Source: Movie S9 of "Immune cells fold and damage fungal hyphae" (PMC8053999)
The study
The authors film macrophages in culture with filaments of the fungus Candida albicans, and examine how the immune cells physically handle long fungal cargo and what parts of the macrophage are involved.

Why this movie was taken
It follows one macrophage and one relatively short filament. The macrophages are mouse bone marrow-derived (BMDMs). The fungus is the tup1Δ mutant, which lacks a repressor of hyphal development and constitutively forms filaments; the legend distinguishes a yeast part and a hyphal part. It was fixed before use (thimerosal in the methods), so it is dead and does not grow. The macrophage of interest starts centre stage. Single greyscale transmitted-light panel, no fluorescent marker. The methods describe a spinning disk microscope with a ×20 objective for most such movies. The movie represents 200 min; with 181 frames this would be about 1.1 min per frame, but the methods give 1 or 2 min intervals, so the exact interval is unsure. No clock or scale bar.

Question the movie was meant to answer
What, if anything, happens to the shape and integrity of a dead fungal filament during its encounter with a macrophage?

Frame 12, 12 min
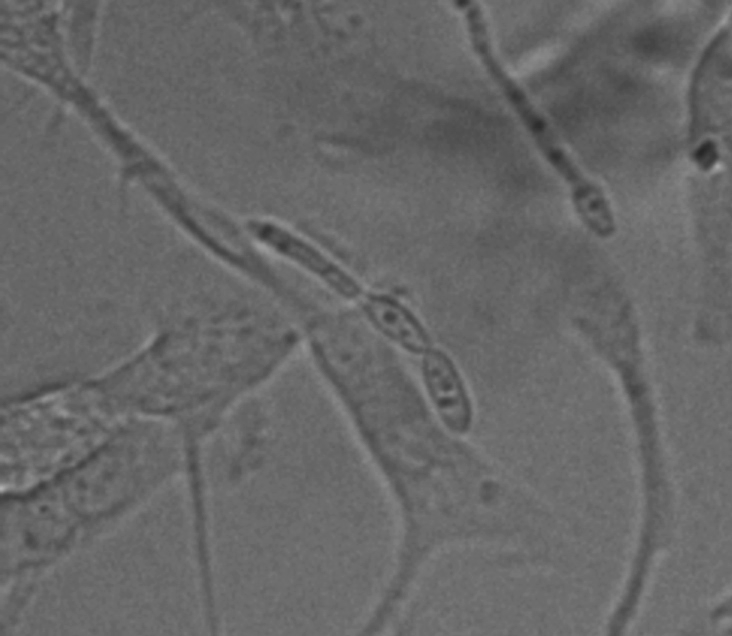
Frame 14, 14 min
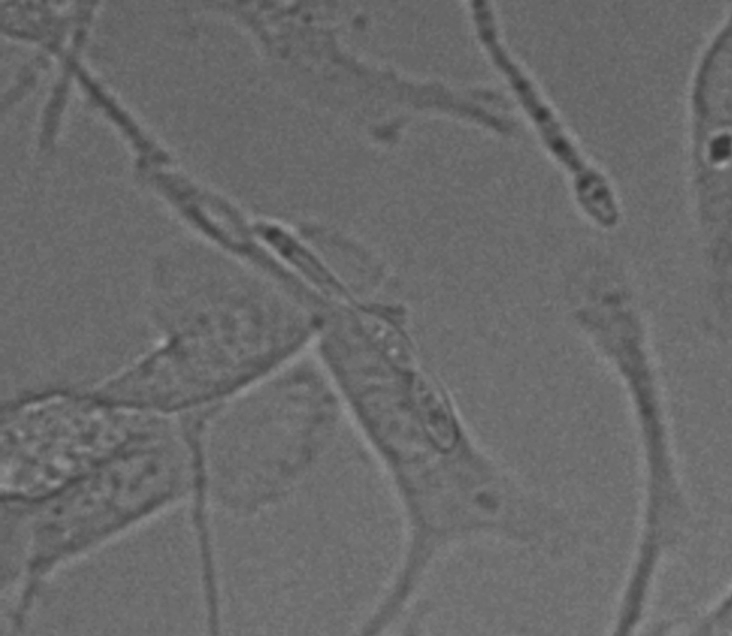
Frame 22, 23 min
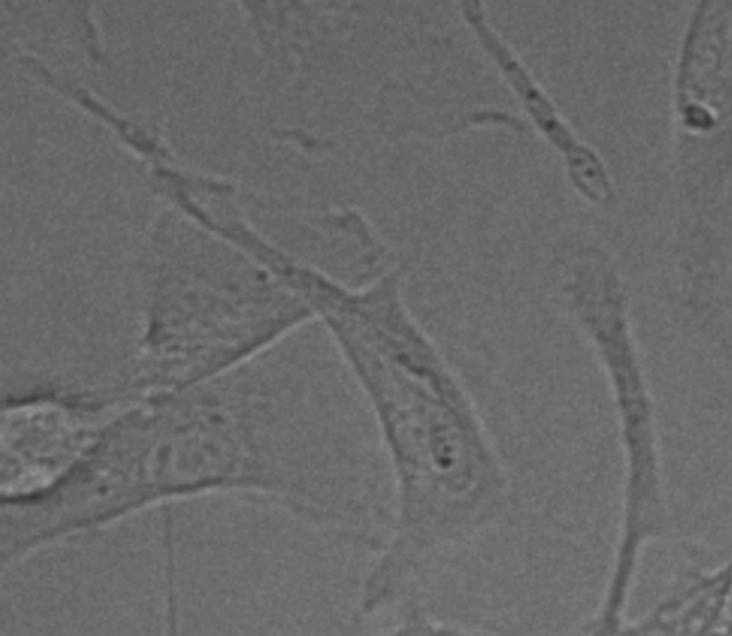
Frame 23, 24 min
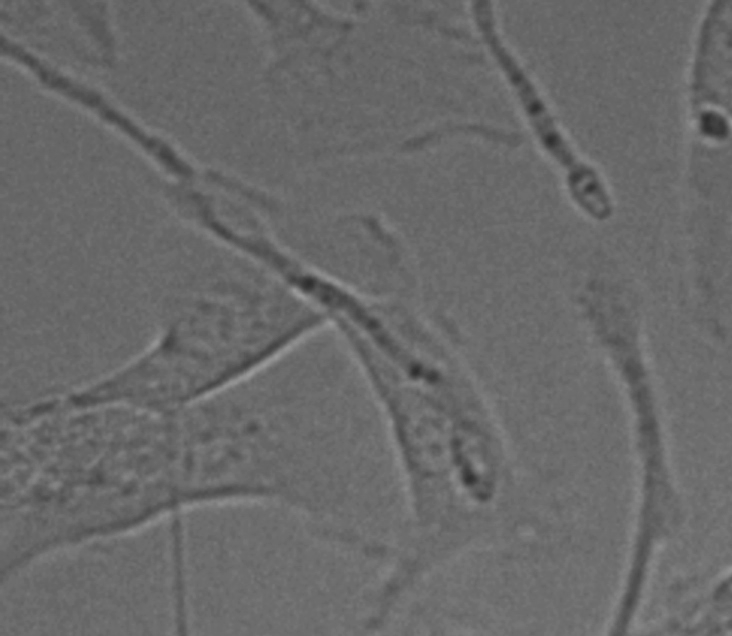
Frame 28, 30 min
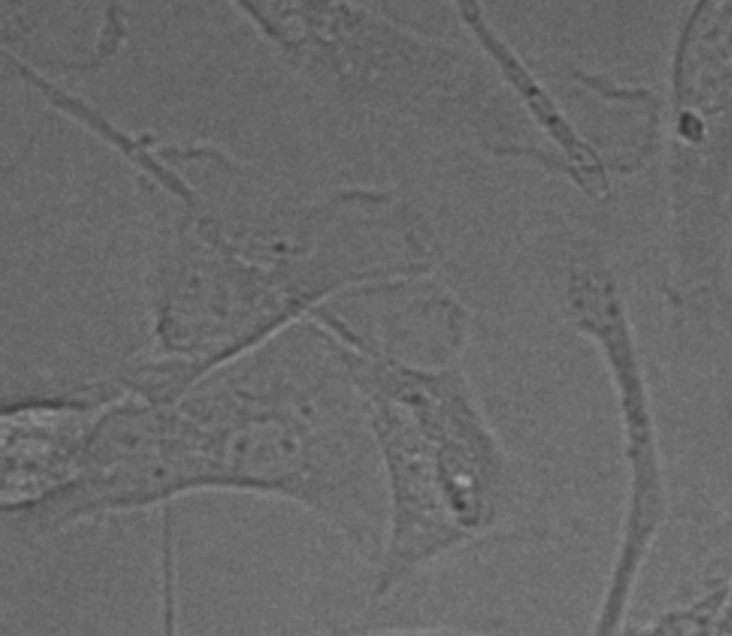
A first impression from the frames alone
The first 'bending' phase could be a rigid roll of an already kinked filament rather than deformation. Seen: the free filament has a resting kink, roughly 25-35 degrees by eye at 9-12 min. At about 80-104 min the outer compartment points to the other side of the hyphal axis by a broadly similar angle, and then holds. In between, the projected chain passes through straight. Inference: a stiff kinked rod rolled about half a turn around its long axis would give the same sequence in a single focal plane: kink, straight, mirror-image kink, stable plateau. Real bending against the resting kink fits equally well. The notes read this phase as bending; only the hook after about 129 min, whose angle clearly exceeds the resting kink, needs deformation. If roll is right, the macrophage first reorients stiff cargo and bends it only late, and the long 'pause' is not a loaded state.

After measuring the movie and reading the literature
Kinked fungus ends mirrored; rolling not shown
One dead fungal filament with a natural kink ended up inside a macrophage kinked by the same amount the other way, but marks in its shaft did not turn over as a simple roll would require, so rolling and real bending cannot be told apart in this single flat movie.

The test that would settle this, depth imaging of a filament with a fixed surface mark, cannot be run on a single-plane movie. The best substitute, granules inside the hypha, came out against a simple roll.

What is seen, in one filament: it arrives already bent, by 22 degrees in 4 of 4 free frames measured. The bend keeps its sense through capture (+17 to +23 at frames 23-25). It is straight in projection at frame 47 and reversed by 49. From frame 58 to 116 it stays at -24.5, SD 2.9, in 59 consecutive frames. So the first reader's observation is confirmed: the long plateau has the size of the resting kink with opposite sign. The reversal is quick, about ten frames in the measurable part. Only the hook after about frame 118, reaching -55 or more, clearly exceeds the resting kink.

What is untested is the cause. In favour of a roll, the final angle matches, the main outer granule changes side (8 of 8 frames before, 4 of 4 after), and the kink region looks out of plane just before the reversal: the outer compartment is narrow and tapered, and the inner granules turn bright at frame 47 but in none of 65 plateau frames. Against it, the shaft is bent more than its mirrored resting shape (-21.5 against -7), and the inner compartment is narrowed before the reversal. Granule h2 should have moved to the other side of the hyphal line and did not: it keeps the resting side in 8 of 8 frames just after the reversal, and the dark material there in 54 of 68 plateau frames, though the bowed shaft accounts for part of that. Some granules move along the filament, so all these marks are imperfect. The chord-length argument is weak, because the chain already measures short at frames 24-25.

I commit to real bending through an out-of-plane state at about 55%, roll with bending at 30%, junction twist at 10%. A strictly rigid roll is about 3%.

Other movies: 0 of 3 show a roll. In the one informative case (S7, one filament) a side bud keeps its side, by eye, during sharp folding.

The paper uses S9 as an example of breakage and scores folding by angle class; in the text I read there is no resting-kink baseline and no roll, and Fig. 1 does not show this filament. Reorientation of long cargo is known. What remains is a caution for this filament only: its resting kink should be subtracted before its early shape is called bending.

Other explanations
1. Roll of about half a turn plus modest bending (about 30%). For: mirrored angle, outer granule side switch, out-of-plane signs. Also chord 279.5 px at the straight frame, when an in-plane straightening should reach about 286; but the two-segment sum is already 280-281 at frames 24-25 while still kinked, and points are by eye, so this is weak. Against: hyphal granules do not mirror, shaft too bent.
2. Strictly rigid half-turn, the first reader's proposal in its pure form (about 3%). For: coarse angle only. Against: shaft bend, hyphal granules, inner compartment.
3. Twist at the junction: outer compartment turns on its own while the hypha does not (about 10%). For: outer mark switches, hyphal mark does not. Against: marks may be mobile.
4. Focus, tilt or tracking artefact (about 2%). Tilt alone does not reverse a kink, and the outlines reverse too.
Granule movement: i1 shifted about 12 px by frame 23 and o shifted distally. This weakens every mark test, both ways.

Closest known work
Nearest opened: PMC8053999 (source). Same movie, same folding; left as new is only the measured baseline: this filament was already kinked, and its first stable shape has the mirrored angle.
PMC10581180 (opened by keyword): Cx43 and hyphal folding, same obtuse/acute scoring; no roll in the passages returned.
PMC11025115 (opened by keyword): rods turning while wrapped by lipid vesicles; long axis hinges, passive, not an axial roll in a cell.
PMC11410268 (opened by keyword): filamentous E. coli uptake; cites Legionella work (PMC3871431, not opened) in which macrophages reorient filaments to find a pole, before uptake.
PMC5897098 and PMC5638882: search result only (actin cuff on hyphae; nanorod cargo rotation).

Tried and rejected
- My first reading, roll-dominated at 55-60%, was withdrawn after the hyphal mark test was rerun on aligned averages.
- Decisive test not possible here: z-stacks with a fixed surface mark. Also untested: whether the plateau is a loaded state (no force readout).
- Inner granule i2: its sign against the i1-E line flips, but against the h3-i1 line it is + at rest, - at frames 23-25 and + on the plateau; unusable.
- Rank-3 rigid fit not run: two views of a nearly straight chain with unknown depths fit almost anything.
- Frames 26-46: shaft and i1 hidden or out of focus.
- Neighbouring filament bends to an L and straightens, but has no measured resting kink.
- Blob search without seeding found too few points.

